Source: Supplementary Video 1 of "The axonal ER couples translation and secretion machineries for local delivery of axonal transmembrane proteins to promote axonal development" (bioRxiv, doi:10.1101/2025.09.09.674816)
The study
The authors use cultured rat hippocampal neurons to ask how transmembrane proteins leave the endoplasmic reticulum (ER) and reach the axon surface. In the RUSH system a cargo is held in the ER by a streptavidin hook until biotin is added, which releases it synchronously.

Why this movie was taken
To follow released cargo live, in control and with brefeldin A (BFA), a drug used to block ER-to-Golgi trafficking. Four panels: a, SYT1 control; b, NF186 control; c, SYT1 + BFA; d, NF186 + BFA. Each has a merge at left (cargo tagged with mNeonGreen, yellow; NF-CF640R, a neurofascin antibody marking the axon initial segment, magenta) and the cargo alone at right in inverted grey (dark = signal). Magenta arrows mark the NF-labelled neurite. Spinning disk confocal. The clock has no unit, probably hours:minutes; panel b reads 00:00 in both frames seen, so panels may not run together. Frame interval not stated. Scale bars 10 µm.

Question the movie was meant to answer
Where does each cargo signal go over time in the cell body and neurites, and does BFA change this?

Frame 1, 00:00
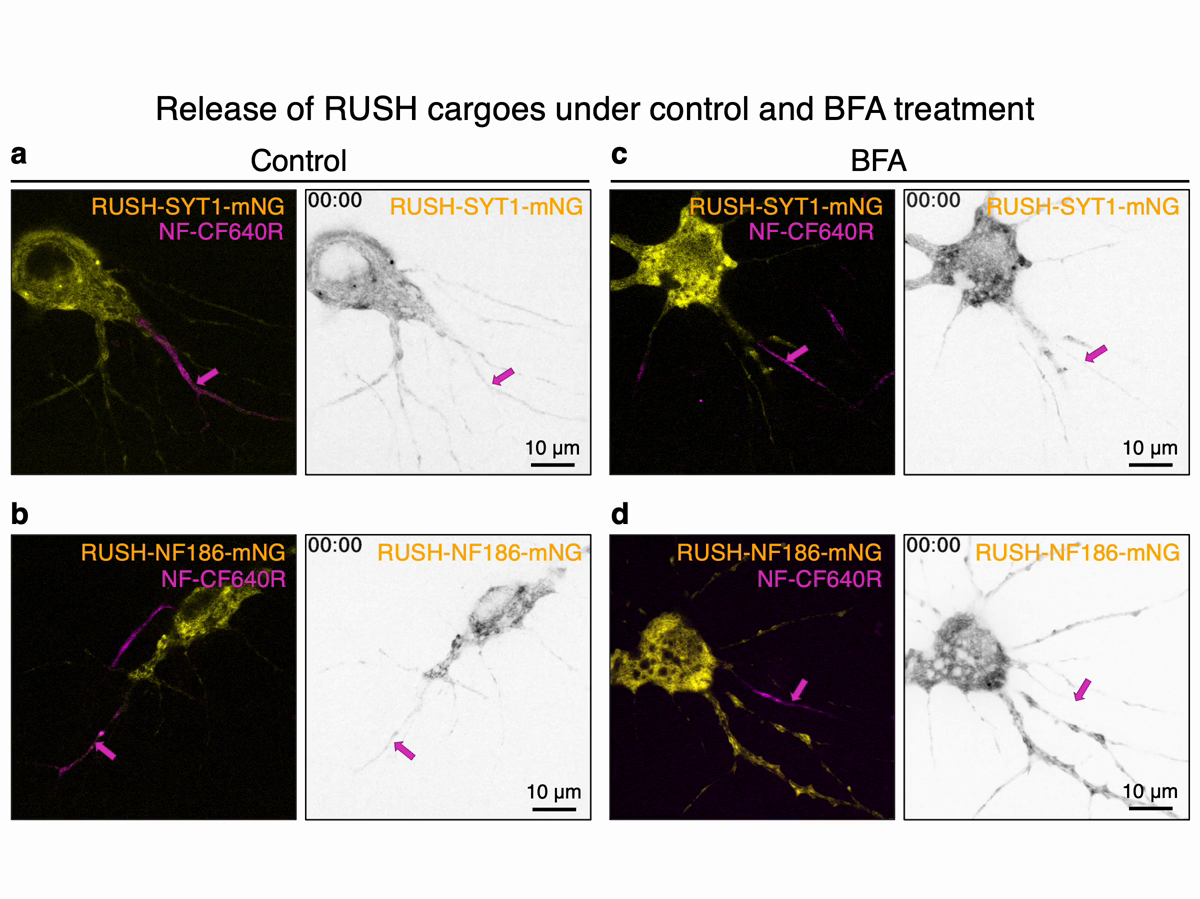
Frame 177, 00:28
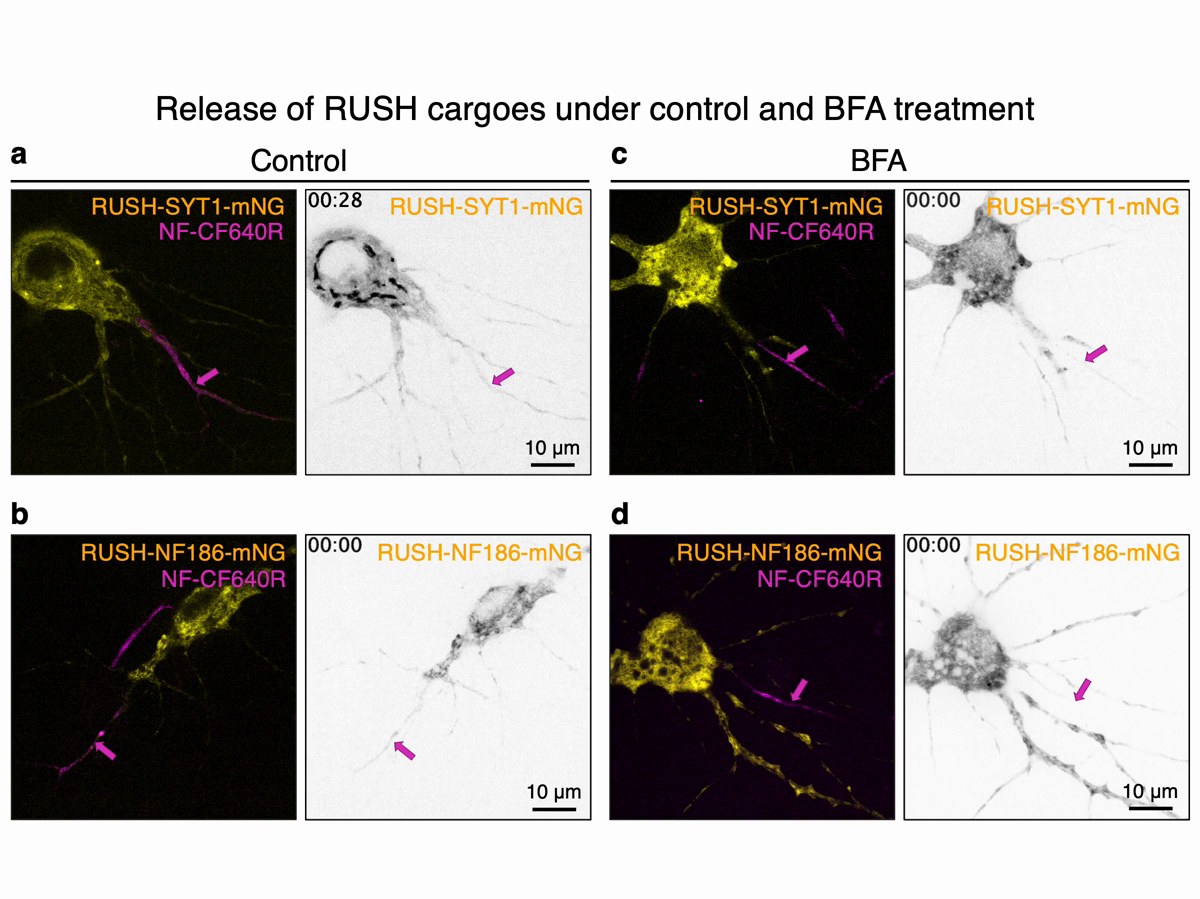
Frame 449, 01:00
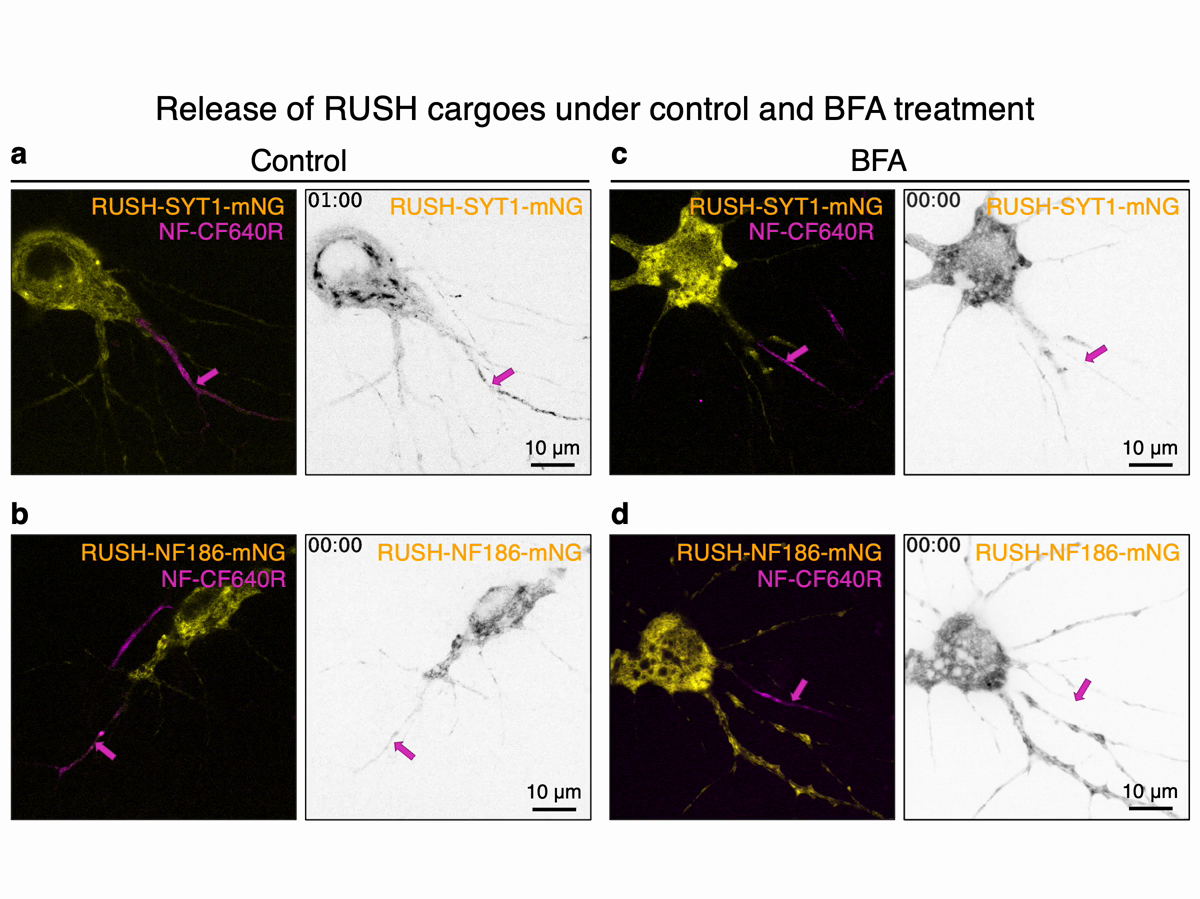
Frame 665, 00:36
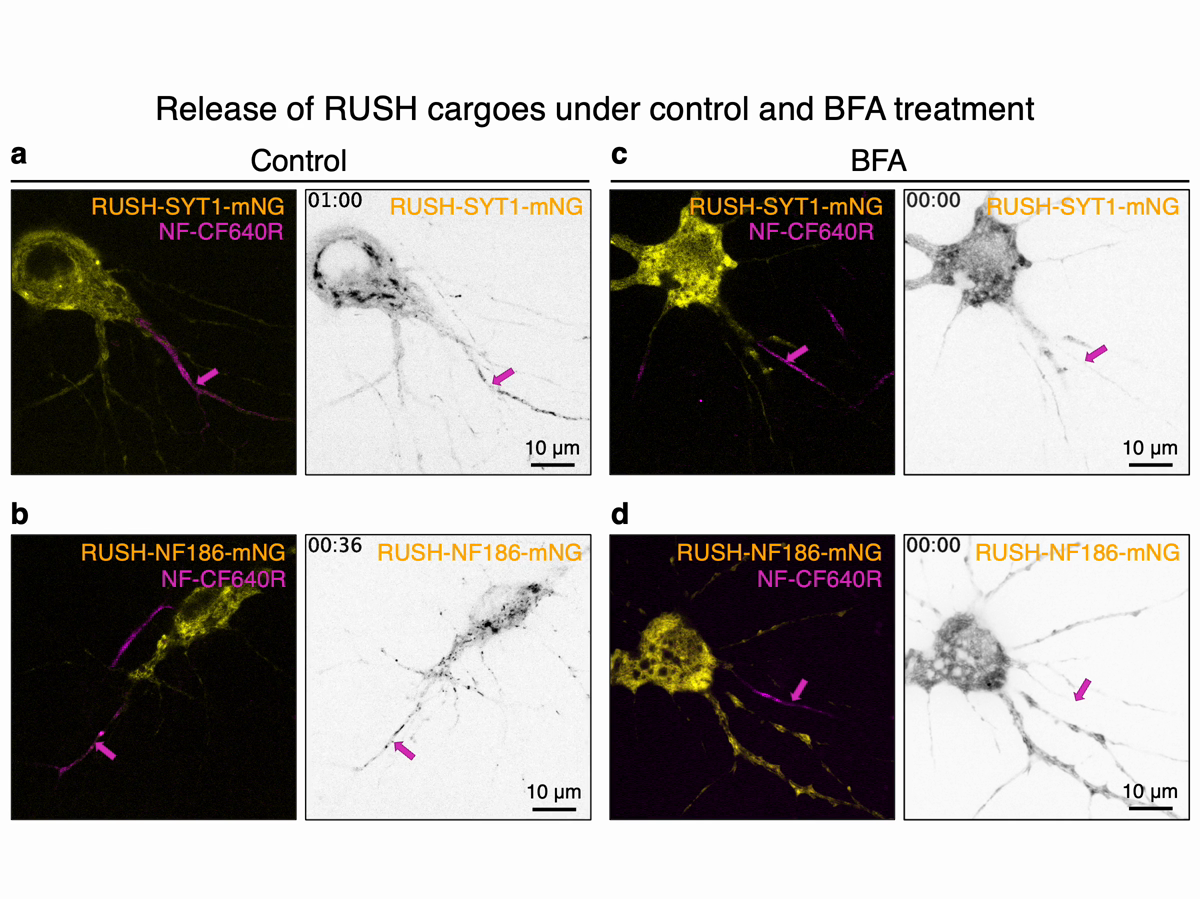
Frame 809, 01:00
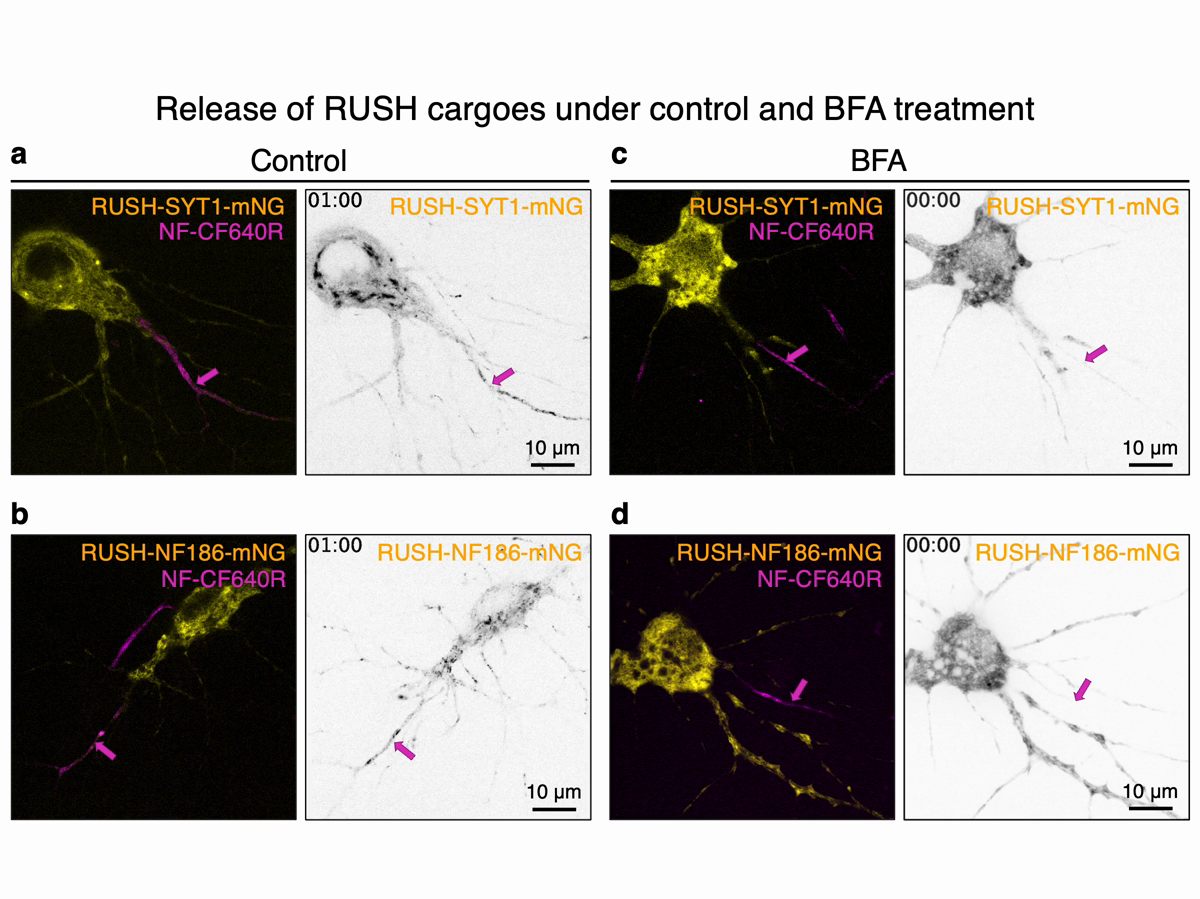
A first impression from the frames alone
SYT1 first appears as a dense stretch at and beyond the arrow, while the axon nearer the soma stays pale. Seen: by about 00:38 SYT1 forms a dense streak just before the arrow and a line beyond it, while the stretch next to the soma is only faintly beaded. That stretch stays weaker to 01:00. A soma-fed stream of carriers moving at constant speed should not leave the near part paler. Established: carriers can move quickly through some axon regions and pause in others, and ER runs along the axon. Inference: carriers may cross the proximal stretch quickly and slow at or after the initial segment, or some cargo may leave local axonal ER. Focus is a simpler option, because the proximal neurite may lie higher than the distal part.

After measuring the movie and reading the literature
New synaptic protein lights mid-axon-segment before its base
In one neuron, a synaptic protein released from the endoplasmic reticulum brightened about twice as much from the middle of the axon's initial segment outward as nearer the cell body; no comparable rise appeared in one neuron given a Golgi-blocking drug, so the protein probably came through the cell body, but focus and slow imaging leave the cause of the uneven pattern open.

In the one SYT1 control neuron filmed, released SYT1 lights up the outer part of the marked axon more than the stretch beside the soma. What would explain this, fast kymographs and z-stacks, is not in the files, so the cause is untested.

The movie holds about one real image per minute and the merge is essentially a still. Drift and background changes are negligible. In a straightened kymograph, SYT1 rises by 10-12 grey levels at 9-15 µm along the neurofascin stretch, 19-25 just before the arrow, and 16-35 beyond it. Summed across the width, the 22-36 µm zone gains 2.0 times as much as the 9-15 µm zone (1.7-2.5 over frames of this axon), and leads in 20 of 21 late frames.

Two corrections matter. The bright part starts inside the most strongly neurofascin-labelled zone, not after the initial segment. And the proximal stretch is populated: bright carriers sit close to the soma by frame 232, and late bead occupancy is about half the distal value.

Where does the cargo come from? Local release should persist in BFA; the paper's counts in severed axons are similar with and without it (Fig. 2k). Yet the single SYT1 + BFA axon gains at most 2.3 grey levels in any bin, and the NF186 + BFA axon at most 1.1. The control rise also follows a Golgi-like build-up in the soma. I infer that most of this signal came through soma and Golgi. These are different neurons with different brightness, and small late rises near the base occur even in BFA, so a weak local share is not excluded.

Why is the near part paler? Order of appearance carries little weight: the lead is one image, published SYT1 carriers cross tens of micrometres between images, and the proximal line sharpens abruptly at that moment, as focus wobble would do. The late floor is highest just beyond the arrow, suggesting cargo that lingers. Against that, the proximal neurite was already broader and dimmer at its peak before release, and its beads are half as crisp. The NF186 control neuron also has a pale base, but its signal falls again farther out. Published SYT1 speeds trend slower, not faster, near the soma, without significance.

The paper does not describe this gradient in the text and figures I read; it cites the video only for the absence of clear soma-to-axon traffic in BFA. Golgi-derived SYT1 entering axons 20-30 minutes after release is known. Only the gradient within the initial segment, in one neuron, remains new.

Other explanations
1. Focus and geometry alone (~40% as the whole cause of the gradient). For: before release the 10-14 µm ridge is wider (1.15 µm against 0.57-0.69 µm) and dimmer at peak (7 against 14); late fine-bead contrast is half the distal value (4.1 against 7.8-8.0); the proximal line vanishes and returns between frames 202 and 208. Against: NF label is strong there, and width-summed ER signal before release is equal (45 against 39-40) while the summed gain differs 2-fold. The ER sum is not background-ring corrected and a nearby dendrite may add to it, and a sum cannot recover light the pinhole rejects. Open; needs a z-stack.

2. Release from local axonal ER as main source (~10%). For: the distal part leads by one image; the source paper shows such release with an axonal hook. Against: local cargo counts are similar with and without BFA in the paper (Fig. 2k, p = 0.072), but no rise like control is seen in 2 of 2 BFA neurons within the hour. A small share is not excluded. An axon-only hook with the initial segment in view is not available in these files.

3. Sampling (~85% as sufficient for the order of appearance only). At published 0.5-0.85 µm/s carriers travel 30-50 µm between images, and the distal zone is ~21 µm against ~6 µm of clean proximal axon. Does not explain the lasting difference.

4. Retrograde return or cargo from other neurites (<5%): direction not measurable at this interval.

5. Display scaling, drift or repeated frames (<2%): against it, checks.

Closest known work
NEAREST: PMC9894587 (opened, passages), SYT1 and SYB2 RUSH with neurofascin-marked AIS in rat neurons. SAME: SYT1 leaves the Golgi about 20-30 min after biotin and runs mainly anterograde into the axon. DIFFERENT: 1 frame/s kymographs; SYT1 0.49 µm/s proximal against 0.85 µm/s distal (p = 0.28), SYB2 significantly slower proximally. Its proximal region is the first 20 µm and its distal site ~150 µm away, so it does not test a step inside the initial segment. LEFT AS NEW: only a two-fold SYT1 gradient within the NF-marked stretch of one neuron during the first half hour after axon entry.

PMC5581344 (opened, passages): forced myosin-V recruitment clusters Rab3 vesicles and peroxisomes on actin patches in the initial segment. SAME: carriers can be held in the proximal axon. DIFFERENT: forced recruitment; untreated Rab3 showed no apparent colocalisation with actin.

PMC7511229 (opened, passages): NF186 vesicles fuse at soma and axon terminal and NF186 reaches the AIS by membrane diffusion; relevant to panel b only.

PMC13734103 (title/abstract only): AIS microtubules restrict lysosome entry.

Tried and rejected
A first path along the magenta ridge in the frozen merge ran a pixel or two off the grey neurite and caught the arrow; I retraced on the late mean image. The 0-9 µm stretch was dropped from ratios because a bright dendrite and soma edge overlap it. One script failed because a saved array had been overwritten; the result was rebuilt. Global brightening or contrast stretching was rejected: background constant, local noise stable at about 3.8-4.2 after the first image, a dendrite not rising. Order of first appearance was rejected as evidence of origin (one image apart, with a focus-like jump). Videos 2 and 3 cannot test the gradient.

